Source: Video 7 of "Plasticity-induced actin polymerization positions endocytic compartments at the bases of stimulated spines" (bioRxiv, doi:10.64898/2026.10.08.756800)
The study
The authors image endosomes and lysosomes in dendrites of cultured rat hippocampal neurons (14-21 days in vitro), stimulate one dendritic spine by uncaging MNI-glutamate with a 405 nm laser (0.5 Hz, 2 min; structural LTP protocol, sLTP), and ask how these compartments behave and how this relates to F-actin.

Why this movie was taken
The neuron expresses Rab4-mEmerald (white puncta; early/sorting endosomes) and the F-actin reporter F-tractin-mScarlet (Tractin), whose images are shown elsewhere. Left panel: before sLTP (Pre). Right panel: the same dendrite after sLTP (Post); the two are separate recordings played side by side. Blue circle: uncaging site. The white outline is not explained; it probably marks the dendrite. Display ranges are stated to match between Pre and Post; images are background-subtracted and thresholded, so faint signal may be missing. Spinning disk or widefield (not specified); 20 frames per second, about 20 s per panel by the printed clocks. Scale bar 5 µm.

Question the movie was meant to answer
How do the number, position and motion of Rab4 endosomes in the dendrite compare before and after stimulation of one spine?

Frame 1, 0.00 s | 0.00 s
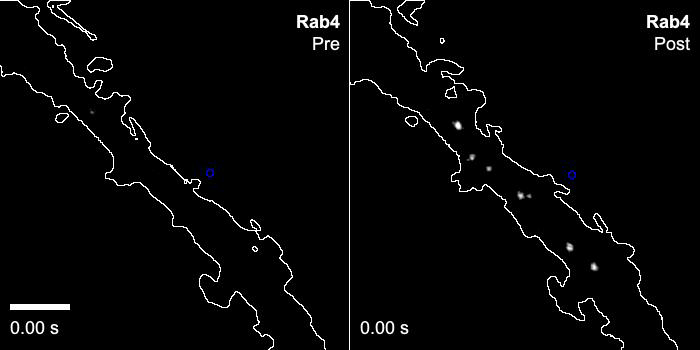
This is a stretch of hippocampal dendrite, a thick shaft bearing spines that receive glutamate synapses. Rab4 is a small GTPase on early/sorting endosomes, where internalized cargo such as receptors is sent back to the membrane by a fast recycling route. From other work, dendritic endosomes travel on microtubules by kinesin and dynein, and can be held up by actin, on which myosins also act. Strong glutamate input drives calcium entry through NMDA receptors, remodels spine actin and increases the demand for recycled AMPA receptors and membrane. The experiment asks whether stimulating one spine changes how many Rab4 endosomes occupy the nearby shaft and how they move.

Before stimulation, the dendrite holds only one faint detectable Rab4 punctum, roughly 11 µm from the uncaging site. After it, about seven puncta, several much brighter, lie along some 16 µm of shaft on both sides of the stimulated spine's position. All are in the shaft, none at the uncaging site itself, the nearest about 4 µm away. Endosomes may have arrived and stopped here, but brighter Rab4 labelling or a shift in focus could lift existing ones above threshold. The outline is also wider beside the site after stimulation, about 4 rather than 3 µm; as its origin is not explained, this could be more actin, added volume or a change in focus. One frame cannot show whether the puncta are moving or held.

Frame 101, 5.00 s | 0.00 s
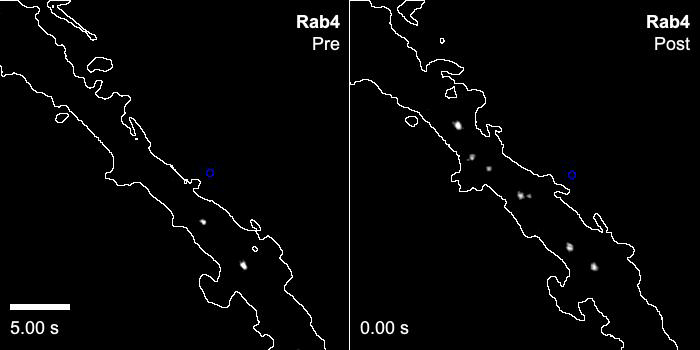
Before stimulation, this shaft is a two-way route for Rab4 endosomes, which probably run along microtubules. One dim endosome can be followed without a break along the shaft, from one side of the future uncaging site, past it to the other. It covers about 16–17 µm in 3.5 s, nearly 5 µm/s on average, with a slower stretch of about 2 µm/s near 3 s, and fades from view without entering the site's spine. That is fast for kinesin or dynein cargo, but the unbroken track points to a single carrier.

From about 4.1 s two more endosomes come in from beyond the site and run the opposite way at about 5–6 µm/s, brightening as they approach. By 5 s they lie about 4 and 8 µm from the site, still moving. One occupies nearly the place the first endosome crossed at 2.5 s, but it arrived there from the other direction and is not a parked organelle.

A much fainter spot, about 14 µm from the site, flickers around threshold without moving. It could be a held endosome that is barely detectable, so the display may hide some stationary Rab4.

The Post clock still reads 0.00 s, so its unchanged puncta are a held frame and not evidence of stalled endosomes.

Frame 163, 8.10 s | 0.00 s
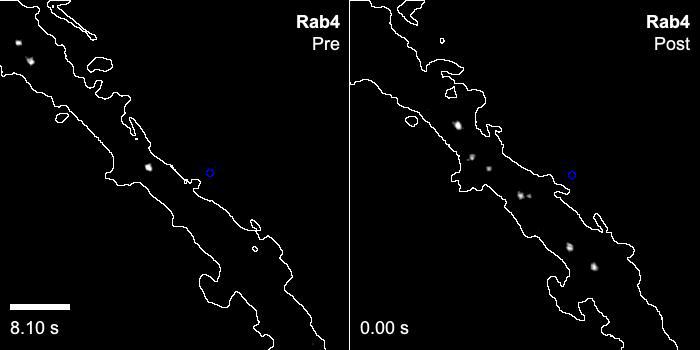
Before stimulation, the two incoming Rab4 endosomes travel on past the unstimulated site, one slowing and the other running through. The brighter one moves at about 5–6 µm/s until 6.6 s, then brakes. From about 6.9 s it advances in small steps separated by brief stops, averaging about 1 µm/s, and by 8.0–8.1 s it has almost halted roughly 5 µm from the site.

The smaller, dimmer one runs ahead at about 6 µm/s and reaches the far end of the segment, where another endosome enters from the opposite direction. They pass at 7.9–8.0 s about 1 µm apart across the shaft, each keeping its heading, probably on separate microtubules.

The brighter one's stepwise braking while its companion keeps going shows that the brake acts on one endosome and not on the whole shaft. Dendritic microtubules are known to have mixed polarity (PMC10035078), so direction alone cannot identify kinesin or dynein. The slowing could reflect motor competition, a track change or local actin drag, but not glutamate uncaging, which has not yet happened. Post is still held at 0.00 s.

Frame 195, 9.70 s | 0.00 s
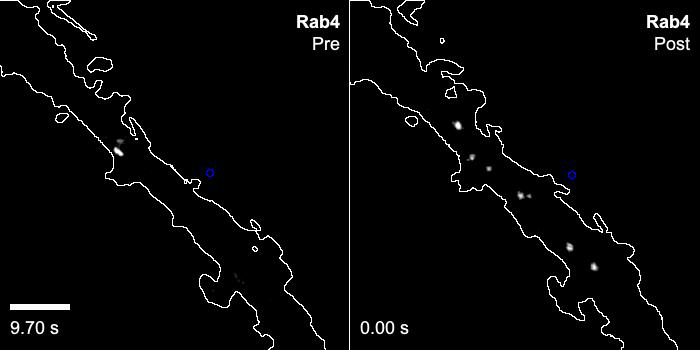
Before stimulation, a Rab4 endosome pauses in the shaft and then moves off again, so stops here can last about a second without any uncaging. The slowing endosome almost halts, creeping about 0.2 µm from 8.1 to 8.9 s, about 5 µm from the site. It then resumes in its original direction at roughly 3–4 µm/s, dimming as it goes. Resuming without reversing fits release from a local obstacle or re-engagement of the same motor team, though neither is visible.

Meanwhile one endosome leaves at the far end and another runs inward near the shaft's edge at about 6–7 µm/s. It is stretched along its path, perhaps from motion during exposure or because it is tubular. By 9.7 s the two travellers are side by side, nearly 1 µm apart across the shaft, probably on separate microtubules, with no sign of fusion. Their dimming and brightening may reflect depth changes, so lost signal need not mean lost Rab4. Post remains held.

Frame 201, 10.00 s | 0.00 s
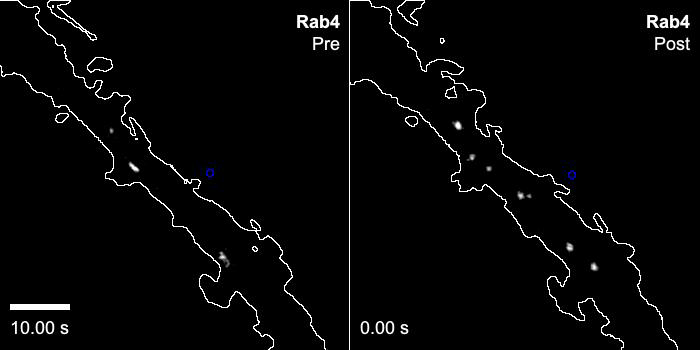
Before stimulation, two Rab4 endosomes pass each other in the shaft and separate, each keeping its direction. The bright inward one covers about 1.8 µm in 0.3 s (roughly 6 µm/s), while the dimmer one moves outward at about 4 µm/s. Their separation supports the earlier reading that they did not fuse, and fits separate microtubules, though the tracks are not labelled.

A third carrier becomes clear beyond the site and runs toward it at about 6 µm/s, so two endosomes now approach the site's stretch of shaft from opposite sides. It brightens as it comes, probably by rising into focus. It is bent and about 1.3 µm long. At this speed an endosome moves only about 0.3 µm within one 0.05 s frame, so motion blur alone cannot explain its length. A tubular recycling carrier, or a few vesicles travelling in train, is more likely; in other hippocampal neurons, Rab4 marks both mobile vesicles and tubules (PMC2808209).

Post remains held at 0.00 s.

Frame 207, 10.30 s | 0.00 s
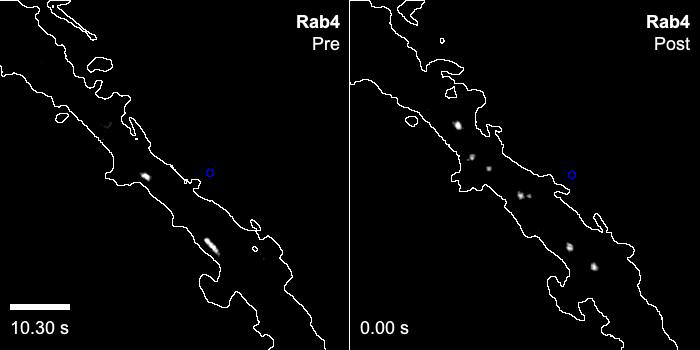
Before stimulation, the two Rab4 carriers keep converging along the shaft, neither pausing nor turning toward the site's spine. The gap between them falls from about 10.7 to 8 µm. The bright inward one runs at about 4–5 µm/s and the one coming from beyond the site at nearly 5 µm/s, both slower than in the last interval. The outward one fades almost to nothing, so it has probably left focus or dropped below threshold.

The carrier from beyond the site changes shape most. It was bent, patchy and about 1.3 µm long, and it becomes a straight, bright rod of about 1.8 µm, aligned with its path. Blur at this speed would add only about 0.25 µm. This favours a tubule over loosely spaced vesicles, although a tight train would look similar. Motors pulling on its leading end may straighten it, or it may simply swing into the focal plane, which would also explain the brightening.

Post remains held.

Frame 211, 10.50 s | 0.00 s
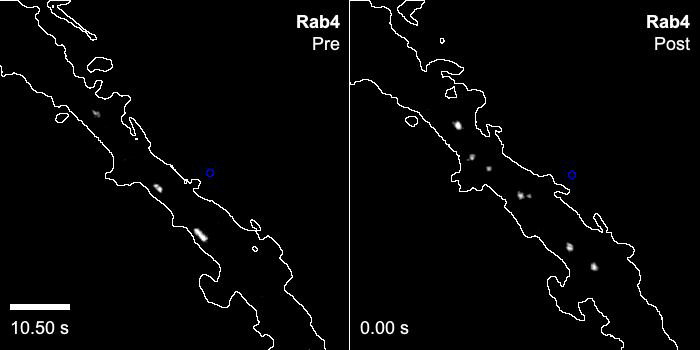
Before stimulation, all three Rab4 carriers keep running and none stops near the site's spine. The inward endosome runs at about 7 µm/s and the elongated carrier at about 6 µm/s, closing their gap from 8 to about 5.3 µm. Both follow the shaft edge opposite the spine, possibly on the same or neighbouring microtubules. The outward carrier, nearly invisible at 10.3 s, reappears farther along at about 7 µm/s, so its fading was temporary and most simply a change in depth.

The elongated carrier shortens from 1.8 to about 1.5 µm as its faint rear gains on the front, and it briefly looks two-lobed. That fits a flexible tubule with swollen ends, but also two vesicles in close train, which weakens the tubule preference.

The three speed up by different amounts, the elongated carrier least, and move in opposite directions. Motors on each carrier probably vary independently; neither shared regulation nor drift of the dendrite is needed. Post remains held.

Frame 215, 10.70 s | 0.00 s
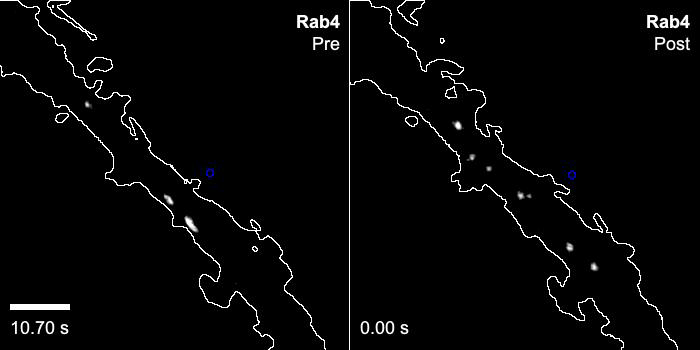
Before stimulation, two Rab4 carriers run almost head-on along the shaft edge opposite the site's spine, and neither brakes noticeably as they near each other. Their centre-to-centre gap halves from 5.3 to about 2.8 µm, with both carriers averaging about 6 µm/s. Their paths lie on almost the same line, so they may share a microtubule or, more probably, use neighbours too close together to resolve.

The elongated carrier has smoothed into a continuous spindle about 1.7 µm long with a tapered rear. That shifts the balance back toward one flexible tubule being pulled from its front, although two tightly trailing vesicles remain possible.

The outward endosome speeds up from about 3 to 7 µm/s while the elongated one holds steady, further evidence that motors on each carrier vary independently. Post remains held.

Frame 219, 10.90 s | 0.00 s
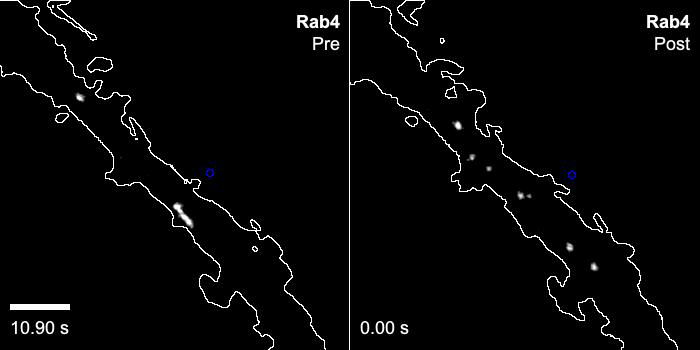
Before stimulation, the inward endosome and the elongated Rab4 carrier meet in the shaft, about 4 µm from the site, and form one continuous two-lobed profile about 2.4 µm long. That is close to their combined lengths just before, so they lie roughly end to end with little overlap. Their approach slows mainly in the last tenth of a second. Until 10.8 s they still close at about 10 µm/s together, but then the elongated carrier's rear hardly advances while the inward one keeps coming.

This late braking could mean that the carriers obstruct each other on a shared or adjacent microtubule, or have tethered. Alternatively, they may be starting to slide past, their overlap hiding the motion. The lack of a gap cannot establish fusion, because the earlier pair also came close and then separated.

The outward endosome continues at about 4–5 µm/s and brightens, so any slowing from contact is local. Post remains held.

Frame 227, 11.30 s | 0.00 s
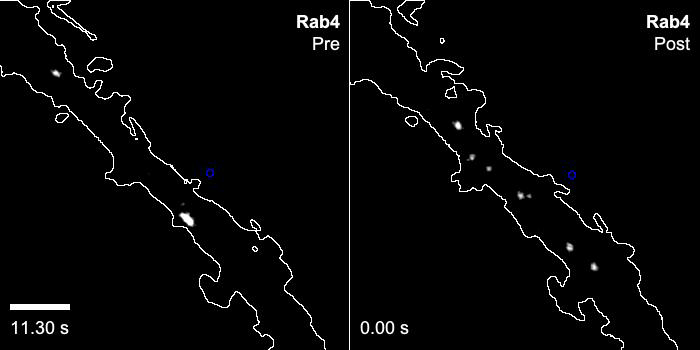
Before stimulation, the inward endosome draws alongside the elongated Rab4 carrier and both stall. Their joint profile shortens from about 2.4 to 1.6 µm, mostly by 11.1 s, and loses its two lobes. It is now no longer than the elongated carrier was alone, so the shorter endosome probably overlaps it side by side. Its centre then creeps only 0.1–0.2 µm by 11.3 s, about 4.4 µm from the site. The elongated carrier has hardly advanced since 10.8 s.

Unhindered at their approach speeds, the two would already have separated on opposite sides, so the encounter is at least delaying them. Opposing motors may be stalled against each other while tethers hold the membranes together, or both carriers may have met an obstacle such as local actin or a microtubule end. Delayed passing and fusion both remain possible, because overlap of two unresolved carriers would look the same, and a saturated signal cannot show whether their contents combined.

The outward endosome keeps running at about 7 µm/s, so transport in the shaft has not stopped generally. This stall needs no uncaging. Post remains held.

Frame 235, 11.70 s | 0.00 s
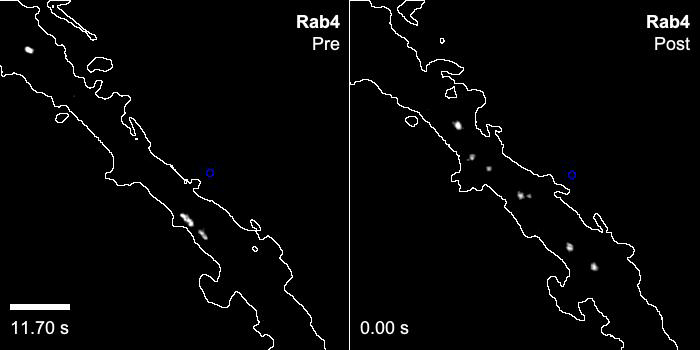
Before stimulation, the stalled Rab4 pair comes apart after a hold of about half a second. One end stays fixed while the other extends toward where the elongated carrier came from, stretching the joint profile from about 1.6 to 2.4 µm by 11.6 s. By 11.7 s it has split into an anchored rod about 1.5 µm long and a dimmer, shorter piece whose leading end moves off at roughly 6 µm/s.

That is the inward endosome's original heading, and the rod and the piece roughly match the elongated and inward carriers in length and Rab4 signal. The simplest reading is that the inward endosome has passed after a delay of about 0.4 s, and that the elongated carrier is the one still held, close to where it braked at 10.8 s, perhaps by an obstacle or disengaged motors. A reversal or an exchange of membrane by fusion and fission remains possible, because their identities were lost during overlap, but lasting complete fusion is now unlikely. A tether pulled apart by motors would fit the stretching.

The outward endosome continues at about 7 µm/s, so the hold remains local. Post remains held.

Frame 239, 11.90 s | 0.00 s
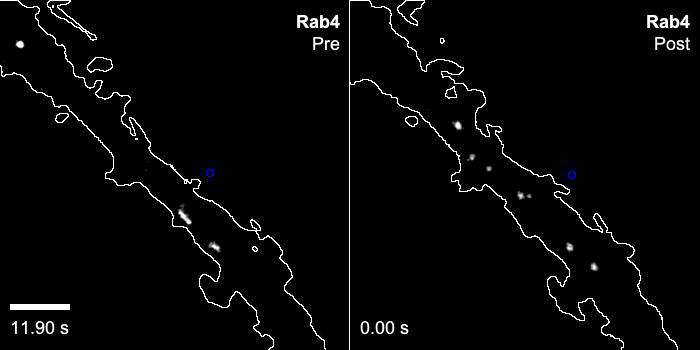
Before stimulation, the two Rab4 carriers that stalled together separate completely, and the piece left behind begins to move. Their centre-to-centre distance doubles from about 1.8 to 3.6 µm. The shorter piece runs off at about 7 µm/s along the inward endosome's old heading, and by 11.9 s it is as bright as the inward endosome was before the meeting. The rod stays put until 11.8 s, about 1 s after it braked, then both its ends shift roughly 0.3 µm the opposite way, the elongated carrier's heading.

Two carriers leaving along their original directions, each with about its original Rab4 signal, make delayed passing more likely than a reversal or a large exchange of membrane. Saturated signal leaves room for a small exchange. The rod moves only after its partner has gone, so mutual obstruction or tethering, rather than an independent obstacle or disengaged motors, gains some support. A faint tip now projects from the rod's leading end, slightly off its axis. It could be a tubule drawn out by motors or a small separate vesicle.

The outward endosome continues at about 4 µm/s. Post remains held.

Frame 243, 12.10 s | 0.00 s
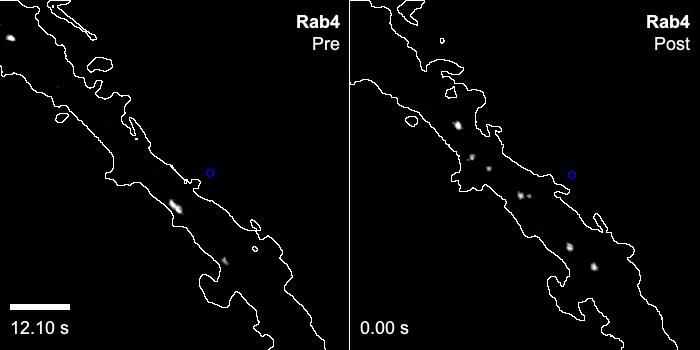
Before stimulation, the Rab4 carrier left behind resumes full-speed transport once its partner has gone, running at about 5–6 µm/s along the elongated carrier's original heading. It passes about 4 µm from the site without turning toward the spine. Its partner runs the other way at about 7 µm/s, widening their separation from 3.6 to about 6 µm. Prompt recovery with no visible reversal strengthens delayed passing with mutual obstruction or tethering, and suggests that motors stayed engaged or re-engaged quickly.

The rod remains about 1.5 µm long and looks two-lobed again, as the elongated carrier did at 10.5 s, supporting that identity. The partner dims to less than half its 11.9 s signal within 0.1 s while running alone, which fits movement out of focus and not membrane given up in the encounter. The rod's faint tip is gone by 12.0 s, so it was no lasting tubule; it may have been absorbed or left focus.

The outward endosome continues at about 5 µm/s. Post remains held.

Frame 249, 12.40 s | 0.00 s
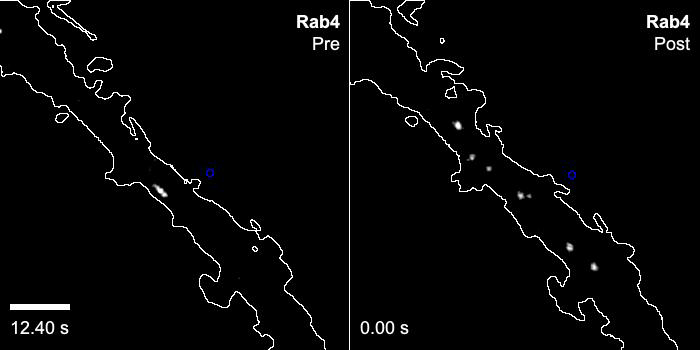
Before stimulation, the Rab4 rod keeps a steady transport run after its delay, covering about 1.9 µm in 0.3 s (roughly 6 µm/s). It is now moving away from the site, about 4.4 µm off, without slowing or turning toward the spine. This fits motors that are fully engaged again, with the encounter leaving no lasting brake. Its length stays near 1.6 µm while its axis and lobes shift slightly. A flexible tubule would do this most simply, although vesicles in close train remain possible.

Its former partner keeps its heading at about 6 µm/s but drops almost to threshold within the first 0.1 s, far from any other visible carrier. Such abrupt fading favours a change in depth. Their separation is about 8.5 µm when the partner is last clearly detected at 12.3 s.

The outward endosome crosses the edge of the imaged segment, so the falling count here reflects through-traffic rather than loss of endosomes. Post remains held.

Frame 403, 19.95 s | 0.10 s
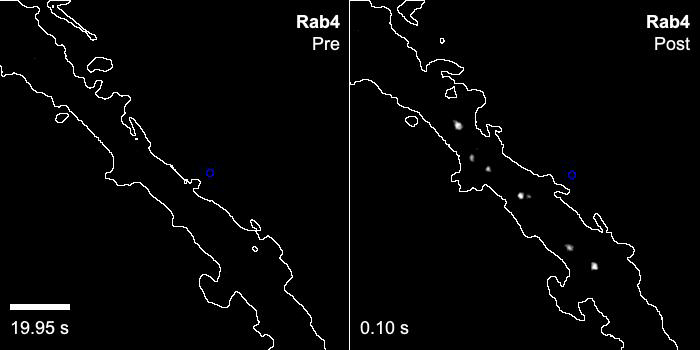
After stimulation, all seven detectable Rab4 endosomes are stationary in the shaft over the first 0.1 s of real Post recording. None shifts by more than about 0.1 µm, whereas the carriers running at 6 µm/s in Pre would cover about 0.6 µm. This now separates genuine low motion from the held frame. Single pauses also occurred in Pre, so 0.1 s cannot show how long these last, but seven at once, on both sides of the site, is new for this dendrite. Disengaged motors or capture by shaft actin are possible; neither is visible. Their brightness flickers without displacement.

Before stimulation, the rod was followed out of the segment on its old heading. It ran at about 6 µm/s, slowed to about 2 µm/s around 14.3–14.9 s, then sped up again and crossed the edge at 16.0 s. Dimming and bending along the way, then a bright rod again, fit a flexible tubule changing depth. From 16.1 to 19.95 s no carrier runs through and only faint, non-moving flickers remain. In all, five clear carriers crossed or ran in the segment in 16 s without staying, so visible Pre endosomes mostly pass through rather than accumulate.

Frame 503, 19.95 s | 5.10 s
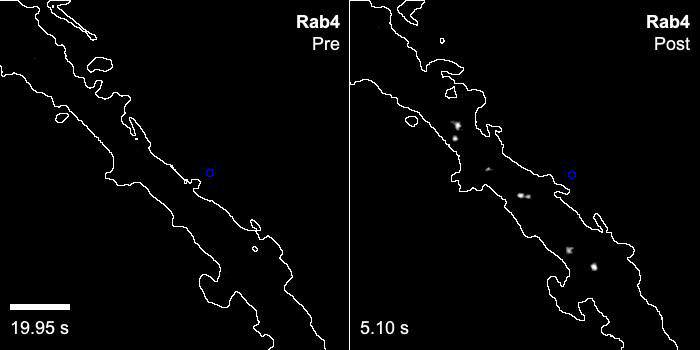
After stimulation, six of the seven Rab4 endosomes remain within about 0.3 µm of their starting positions for 5 s, on both sides of the site. These holds outlast the half-second to two-second slow phases seen in Pre, so local trapping or disengaged motors is more credible than a chance pause. In other stimulated hippocampal dendrites, actin polymerizes in the shaft and confines receptor-carrying vesicles (PMC11326776); that could apply here, but actin is not shown. The close pair keeps its roughly 0.7 µm spacing, which would fit a shared anchor or one two-lobed organelle. Shape and brightness changes without net travel suggest restrained membranes that still flex or shift in depth.

The seventh shows the hold is not universal. It rests for about 1 s, then creeps about 2 µm away from the site at roughly 0.5 µm/s, some tenfold slower than the Pre runs, closing to about 1.2 µm from the bright endosome ahead. Its persistent direction favours active transport over diffusion: microtubule motors under drag, or perhaps myosin on actin. None enters the stimulated spine. This movie has no unstimulated control, so it cannot by itself assign the change to uncaging. Pre is now the held panel.

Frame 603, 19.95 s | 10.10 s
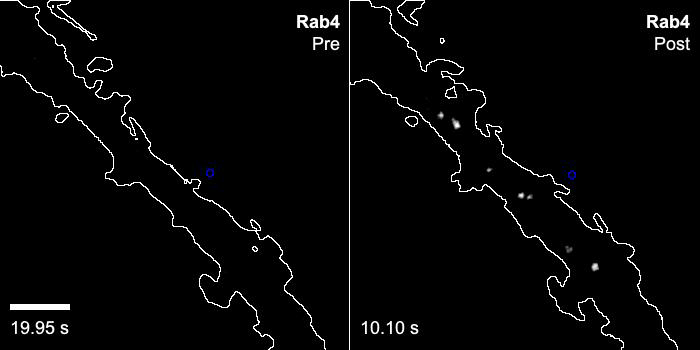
After stimulation, the creeping Rab4 endosome works its way past the stationary bright one and continues. It slides along the neighbour's side at roughly 0.2–0.4 µm/s, nearly stalls between about 8 and 8.8 s, then averages about 1 µm/s as it clears the neighbour by 10.0 s, with a short burst near 2 µm/s. The stall beside the neighbour and the speed-up after leaving it suggest local crowding or a brief tether. Its unchanged heading over about 10 s strengthens active transport over diffusion, and about 1 µm/s is ordinary motor speed, though well below Pre runs. The two separate again, so they did not lastingly fuse.

The neighbour shifts by only about 0.2 µm while being passed, which argues for a firm anchor, though which one is unseen. The other five endosomes also hold position for 10 s in total, flickering in brightness, and none enters the stimulated spine. The shaft therefore still permits transport, with holding specific to individual endosomes.

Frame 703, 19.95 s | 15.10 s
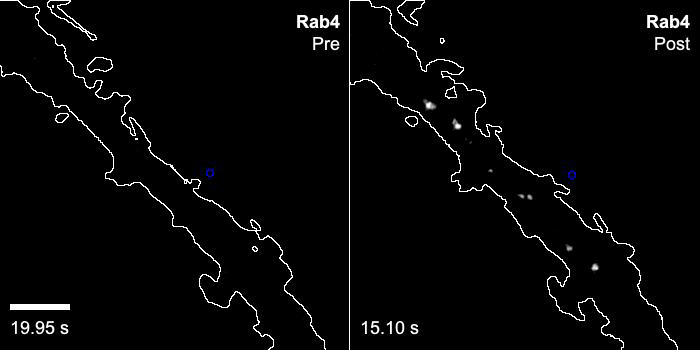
After stimulation, the mobile Rab4 endosome advances in bouts and then parks, so holding can apply to a carrier that was recently moving. It rests until about 11.5 s, covers roughly 1.2 µm on its old heading by 12.6 s, at about 1 µm/s, then stays within about 0.1 µm to 15.1 s. Both rests occur at least 1.5 µm from the neighbour it passed, so crowding by that neighbour cannot explain all its stops. Intermittent motor engagement or local capture by actin would fit, though neither is visible.

At 14.4 s a small dim spot appears just under 1 µm ahead of the parked endosome; by 14.6–14.8 s the endosome is stretched toward it and then broader and brighter, and stays so to 15.1 s. A small vesicle may have joined or docked with it, as Rab4 vesicles are known to do with larger endosomes (PMC2808209), but a change of shape or depth would look similar. A faint speck behind the neighbour lasts one frame and has flickered near the same place before, so it is not evidence of a passing carrier.

The other six hold position, the close pair still about 0.7 µm apart, so the holds now reach 15 s for these. None enters the stimulated spine.

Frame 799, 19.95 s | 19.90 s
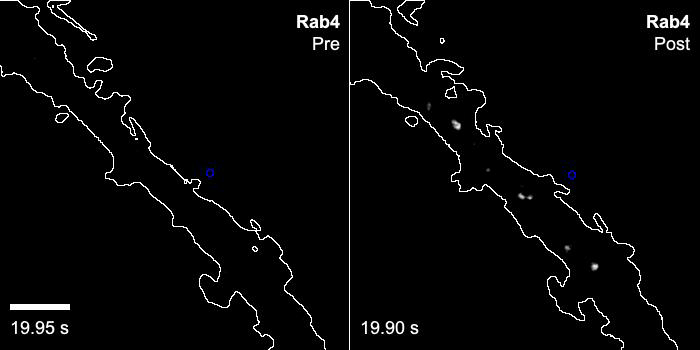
After stimulation, six Rab4 endosomes end the 20 s recording almost where they began, on both sides of the site, and none enters the stimulated spine. No fast run crosses the segment in these last 5 s. Pre also had a lull of about 4 s, so a short gap alone would mean little, but Post shows no such run in 20 s, against five carriers in the first 16 s of Pre. Through-traffic has thus given way to mostly held endosomes. In this study's mock-stimulated dendrite (laser without caged glutamate), Rab4 endosomes still run at several µm/s afterwards, so laser exposure alone is an unlikely cause. That dendrite also has endosomes that sit still before and after, so holding itself does not require stimulation. Stronger anchoring, perhaps by shaft actin, or reduced motor engagement would explain the shift; neither is visible.

The formerly mobile endosome stays parked within about 0.4 µm but dims from about 16 s, becoming barely detectable near 17.5 s before faintly reappearing. A depth change fits best; departure of a second carrier or Rab4 loss is possible, and lasting fusion gains no support.

The neighbour broadens around 16.7 s, then briefly extends a short tail, while the close pair sometimes looks bridged. Both suggest anchored but flexible membranes, though separate vesicles remain possible.

